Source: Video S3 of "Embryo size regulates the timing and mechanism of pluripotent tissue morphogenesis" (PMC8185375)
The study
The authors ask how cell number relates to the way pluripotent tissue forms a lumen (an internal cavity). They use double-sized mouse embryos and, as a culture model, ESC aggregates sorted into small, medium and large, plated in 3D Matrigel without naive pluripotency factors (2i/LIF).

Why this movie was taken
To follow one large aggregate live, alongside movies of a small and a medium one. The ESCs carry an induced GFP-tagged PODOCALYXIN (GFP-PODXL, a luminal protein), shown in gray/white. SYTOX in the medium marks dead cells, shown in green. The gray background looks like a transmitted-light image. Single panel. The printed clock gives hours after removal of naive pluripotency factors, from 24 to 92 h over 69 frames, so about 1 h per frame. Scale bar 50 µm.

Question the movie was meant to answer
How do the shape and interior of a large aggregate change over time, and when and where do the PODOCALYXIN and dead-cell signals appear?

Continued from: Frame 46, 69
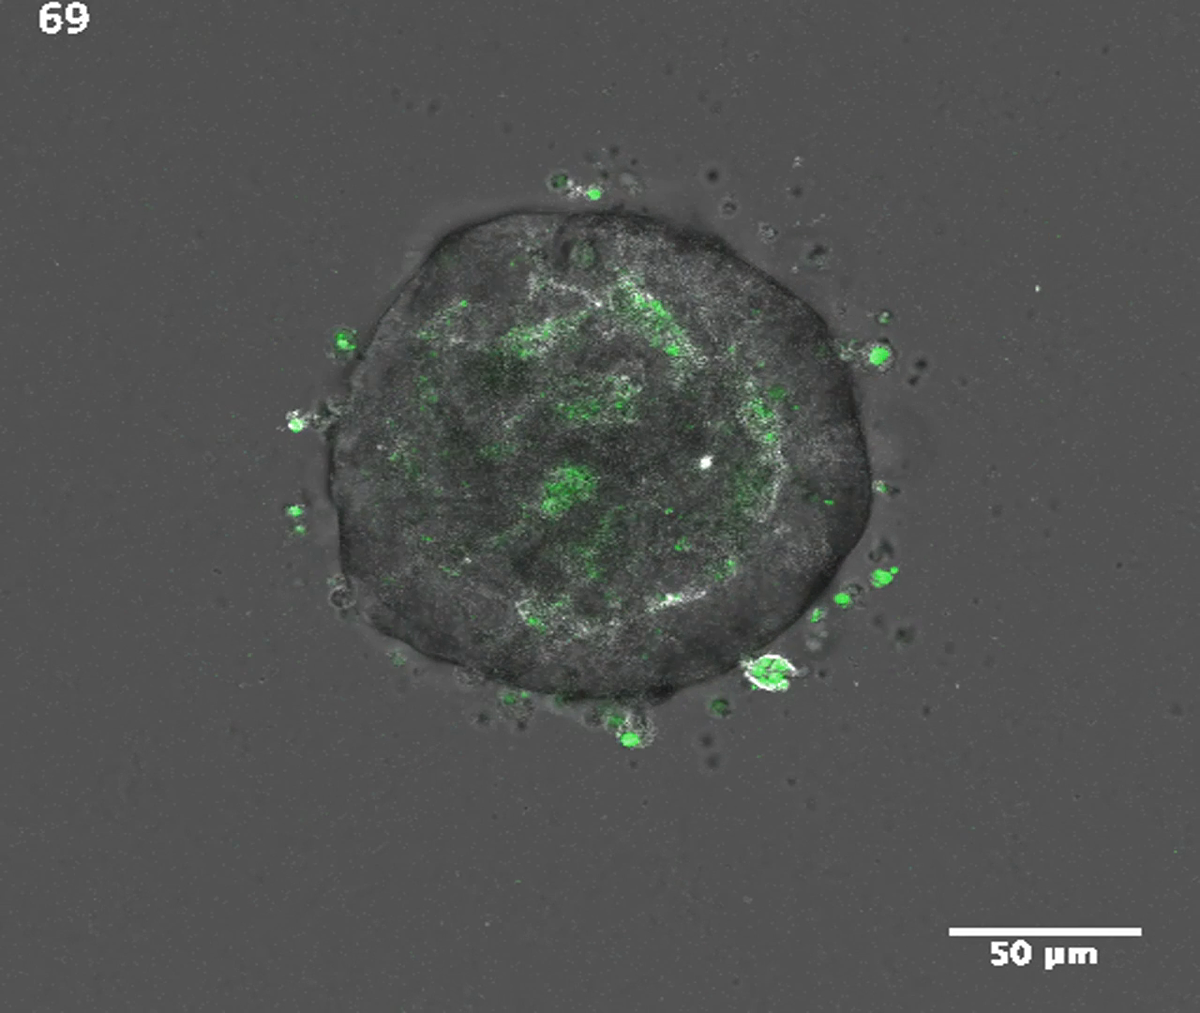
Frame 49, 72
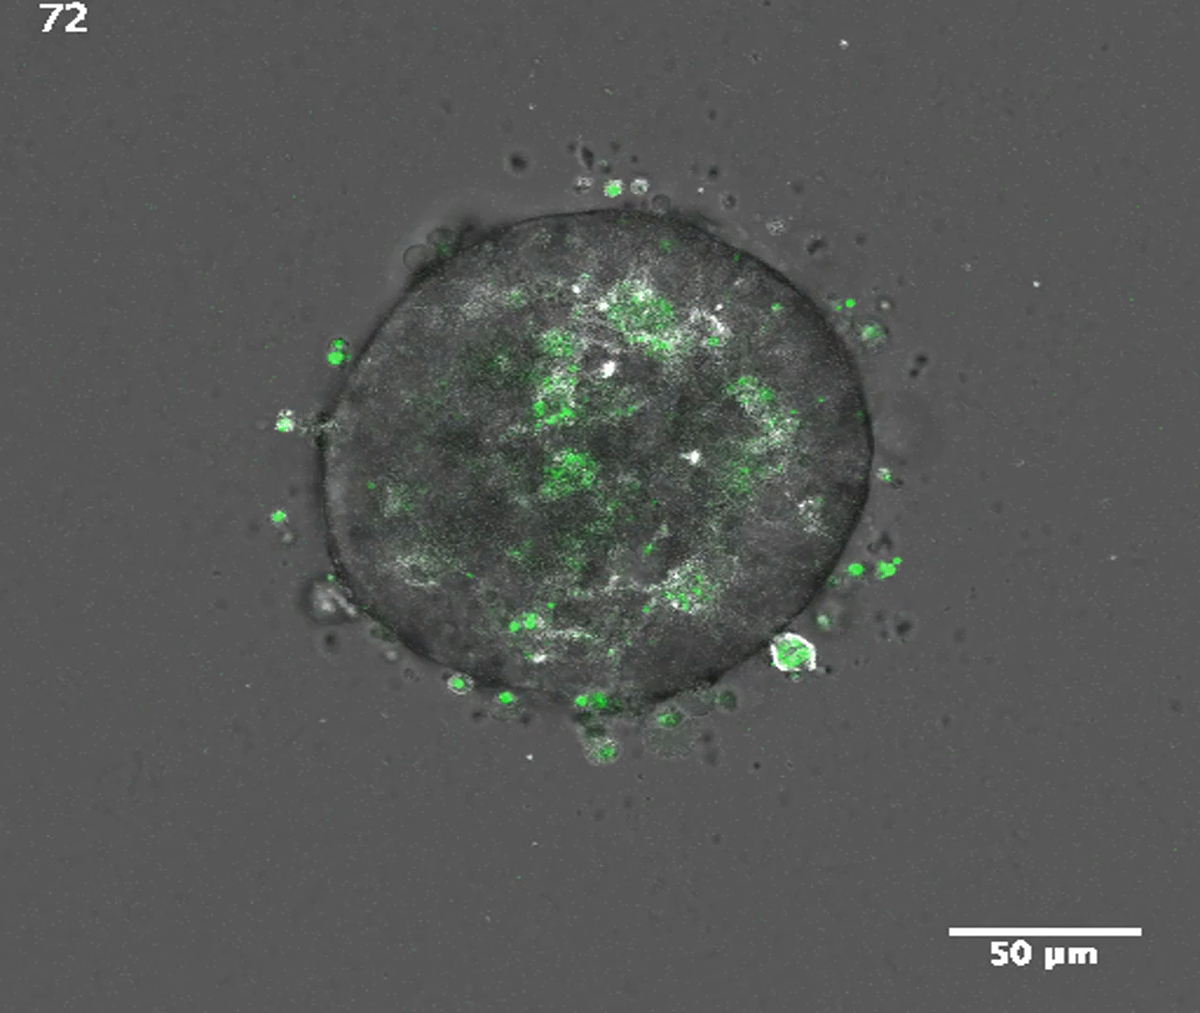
The inner cells are reorganising the PODXL boundary into separate pockets where apical membrane and dead material lie together, rather than one continuous apical surface. By 71 to 72 h the arc has broken into clusters: one about 20 µm wide under the upper rim, others inside the side and lower flanks, and a column running toward the core. In the upper and lower-flank clusters, PODXL lies partly around stippled SYTOX. These are probably small apical clefts holding debris or released DNA, though clustered dying cells could look alike. My inward-facing arc may therefore be a row of local sites not yet joined; a focal shift could also break it up.

The rim stays largely SYTOX-free and its outline becomes rounder, as expected of a cohesive epithelium under even tension. Width is nearly steady, at about 142 µm.

The central SYTOX patch is bright again by 72 h, but the empty gel also brightens at 72 h, here and in the movies of a small and a medium aggregate, so recording or culture conditions changed and this last rise cannot be read as new death. Compact PODXL spots without SYTOX, one persisting since 69 h, may be tiny apical sites or vesicle stores. No clear cavity is open.

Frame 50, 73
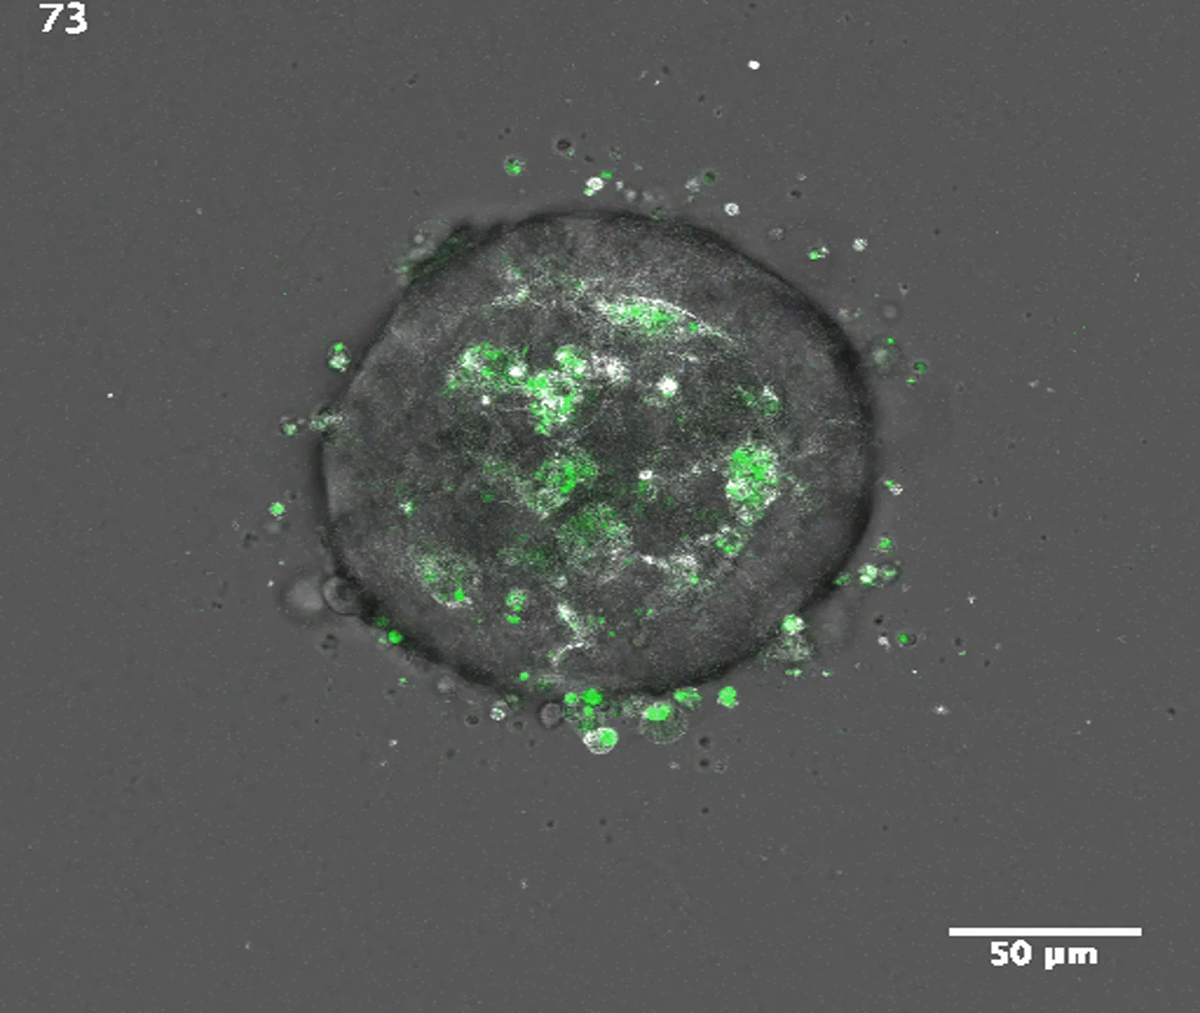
The upper site now looks like an apical cleft: PODXL forms a thin, smooth line about 35 µm long, roughly 20 µm beneath the surface, with SYTOX-positive material packed on its core-facing side. That is the arrangement expected if several neighbouring rim cells share one apical surface and dead inner cells lie against it. It strengthens the cleft reading over a simple dying cluster, at least here, although the space is filled rather than open.

Elsewhere PODXL and SYTOX stay mixed in compact clumps in the upper core, centre and side flank, while near the lower rim PODXL forms short branching lines largely without SYTOX, probably apical contacts with little debris.

SYTOX-positive area inside rises by over half in this hour, but it at least doubles in the smaller aggregates in the same hour, and the optical section changes abruptly here and in the medium one. The recording was therefore probably interrupted, with the plane, detection or dye changed, so neither the brighter SYTOX nor the newly sharp PODXL can be read as a sudden burst of death or delivery. The rim remains largely SYTOX-free, and width holds near 144 µm.

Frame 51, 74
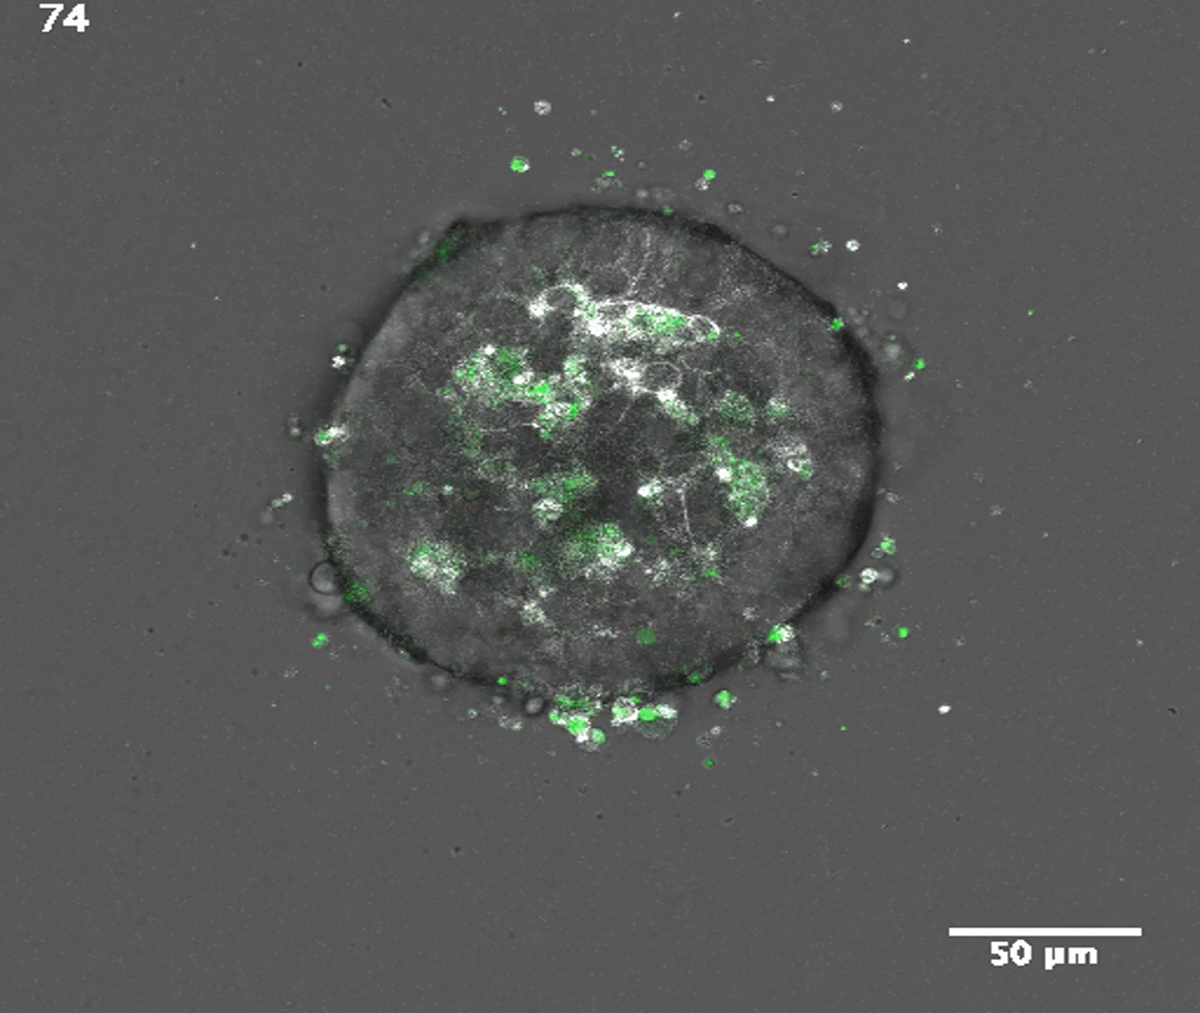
The upper cleft now looks like an enclosed apical pocket. PODXL surrounds it on both the rim and core sides, tapering to a smooth rounded end, and the pocket is about 35 by 12 µm with SYTOX-positive material inside. This refines my last note, which placed dead material against a single rim-side surface: inner cells may also contribute apical membrane, although PODXL carried on the debris could look the same.

From the pocket, PODXL arches sideways over a SYTOX-free cell, and just below it outlines another, so living cells probably lie between neighbouring apical sites and keep them separate. Thin PODXL lines also run from the pocket toward the surface, probably the lateral borders of tall rim cells, which supports the columnar reading.

SYTOX-positive area inside falls by about half while bright PODXL area rises by about half. The medium aggregate shows the same opposite changes in this hour, and SYTOX on the debris outside also falls, so detection or dye conditions probably changed and this is not evidence of clearance or of new PODXL delivery. The pocket remains filled, other mixed clumps persist, and width stays near 144 µm.

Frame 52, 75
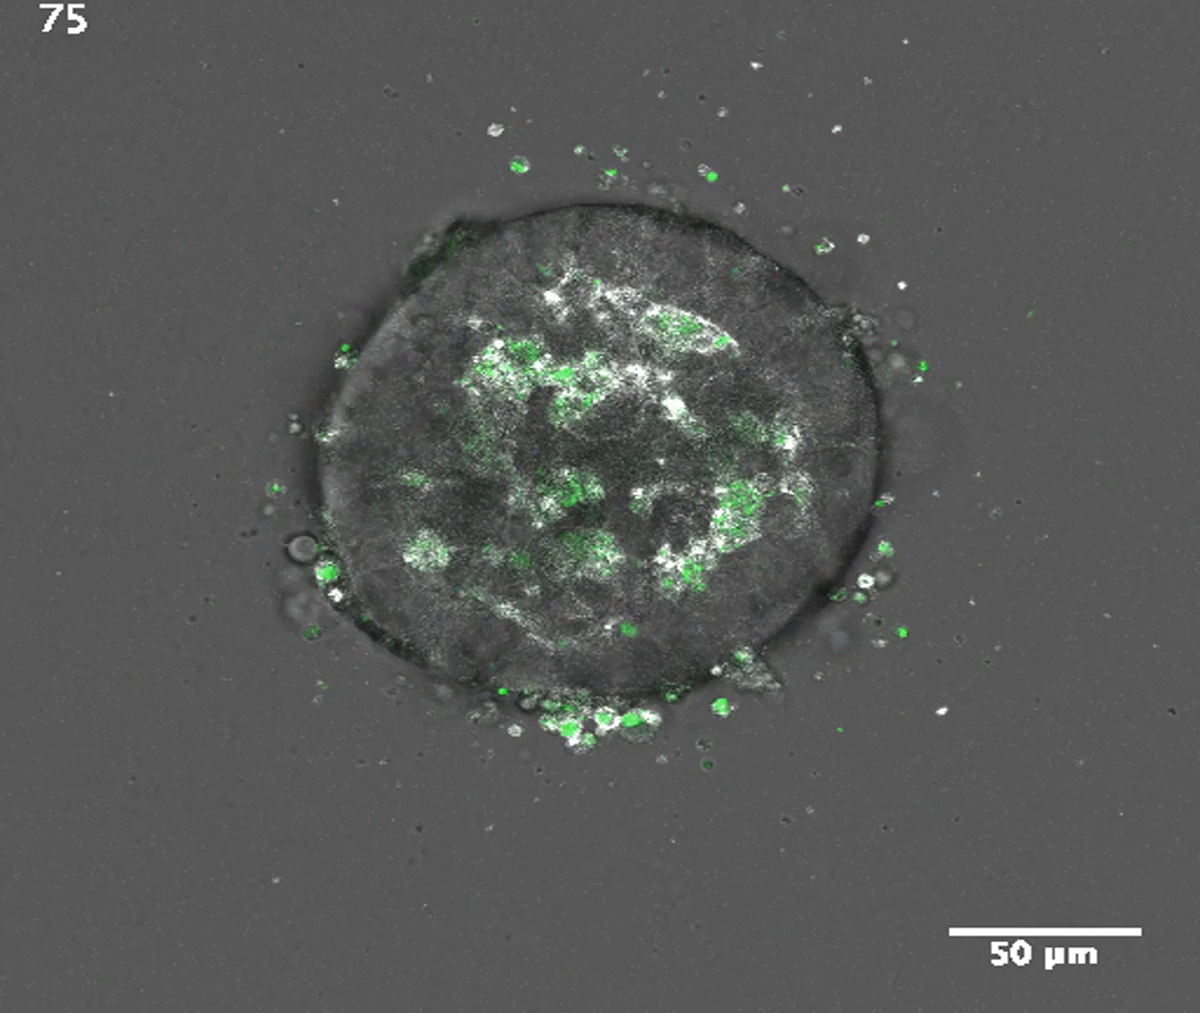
Neighbouring apical sites may be starting to link up, which would be a step from scattered pockets toward a shared inner surface. Along the side flank, a compact PODXL/SYTOX clump and the fainter patch below it now form one strip about 35 µm long. In the upper core, separate mixed clumps are bridged by PODXL. Inside the lower flank, PODXL makes a curved line about 30 µm long and largely free of SYTOX, so rim cells there probably share an apical surface with little dead material against it.

The upper pocket persists with its tapered end and SYTOX-positive contents, which supports a real enclosed site. The arch over its neighbouring cell and the thin lines toward the surface are no longer distinct, so my lateral-border reading remains tentative.

A focal shift could produce some of this linking within an hour. Dead material still fills the sites, the rim stays mostly SYTOX-free, and width is about 146 µm, so no cavity has visibly opened.

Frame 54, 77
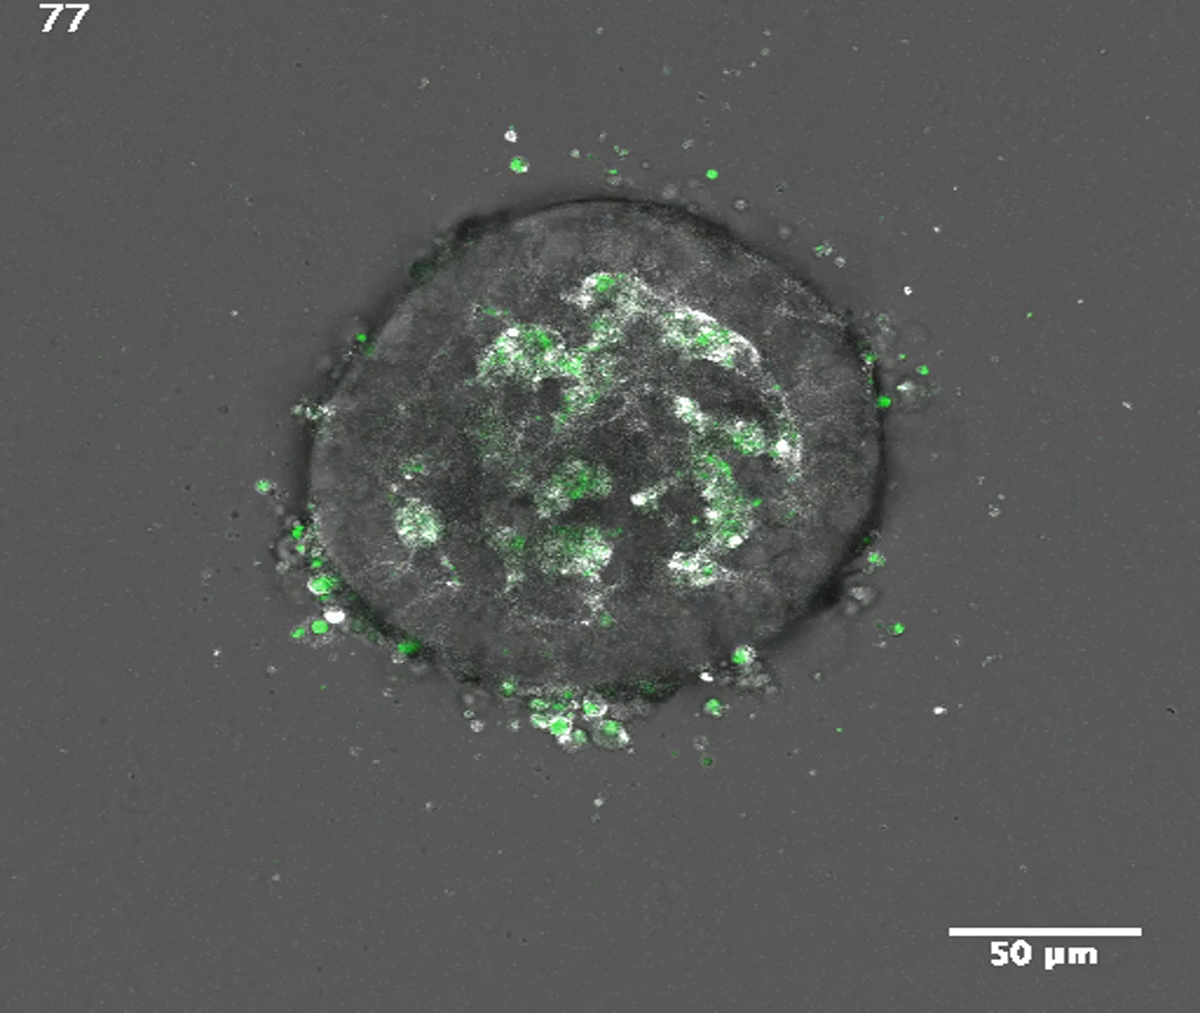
The rim cells along the upper and side flank now appear to share a longer apical surface. At 76 h the PODXL line on the rim side of the upper pocket extends beyond its tapered tip, and by 77 h a thin, smooth arc of roughly 55 to 60 µm runs on to the side-flank site, about 20 µm beneath the surface. Neighbouring cells are probably joining their apical faces end to end, which is the strongest sign so far of linking between sites. Just inside the arc lies a darker, SYTOX-free area that could be living cells or a narrow cleft.

Linking is not uniform. The upper-core clumps now connect toward the upper rim site, but their earlier bridge toward the side has gone, the side strip is partly split, and the curved lower-flank line is lost by 76 h. Those links may have been local or focal, so I overstated them. SYTOX-positive material still fills the pockets, and width is about 149 µm.

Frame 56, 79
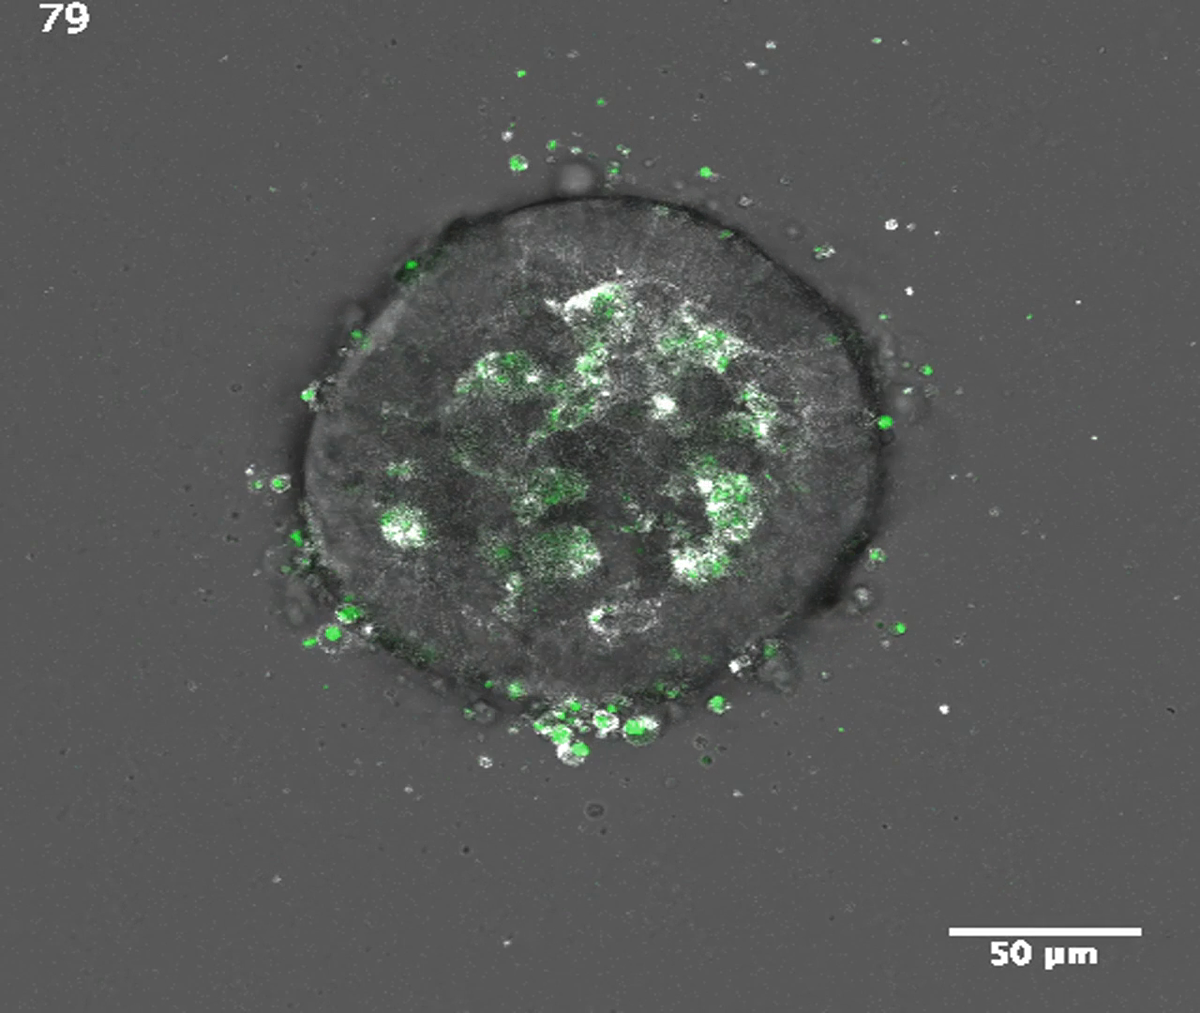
Rim cells near the lower edge have probably assembled a new apical site that holds little dead material. PODXL is only a few faint branches there at 77 h, gathers into a bright patch by 78 h, and by 79 h outlines an oval about 19 by 9 µm, roughly 15 to 20 µm beneath the surface. Its interior is largely SYTOX-free, unlike the early central ring, so it is a better candidate for a small lumen formed by membrane separation. A living cell outlined by PODXL could look similar, and its inside is not clearly empty.

The long upper arc persists at 78 h but breaks into grainy clusters by 79 h, so the linking I stressed was either unstable or lost to a focal shift. Faint radial lines between the upper cluster and the surface again suggest tall rim cells. SYTOX-positive material still fills the other clumps, no shared cavity opens, and width holds near 150 µm.

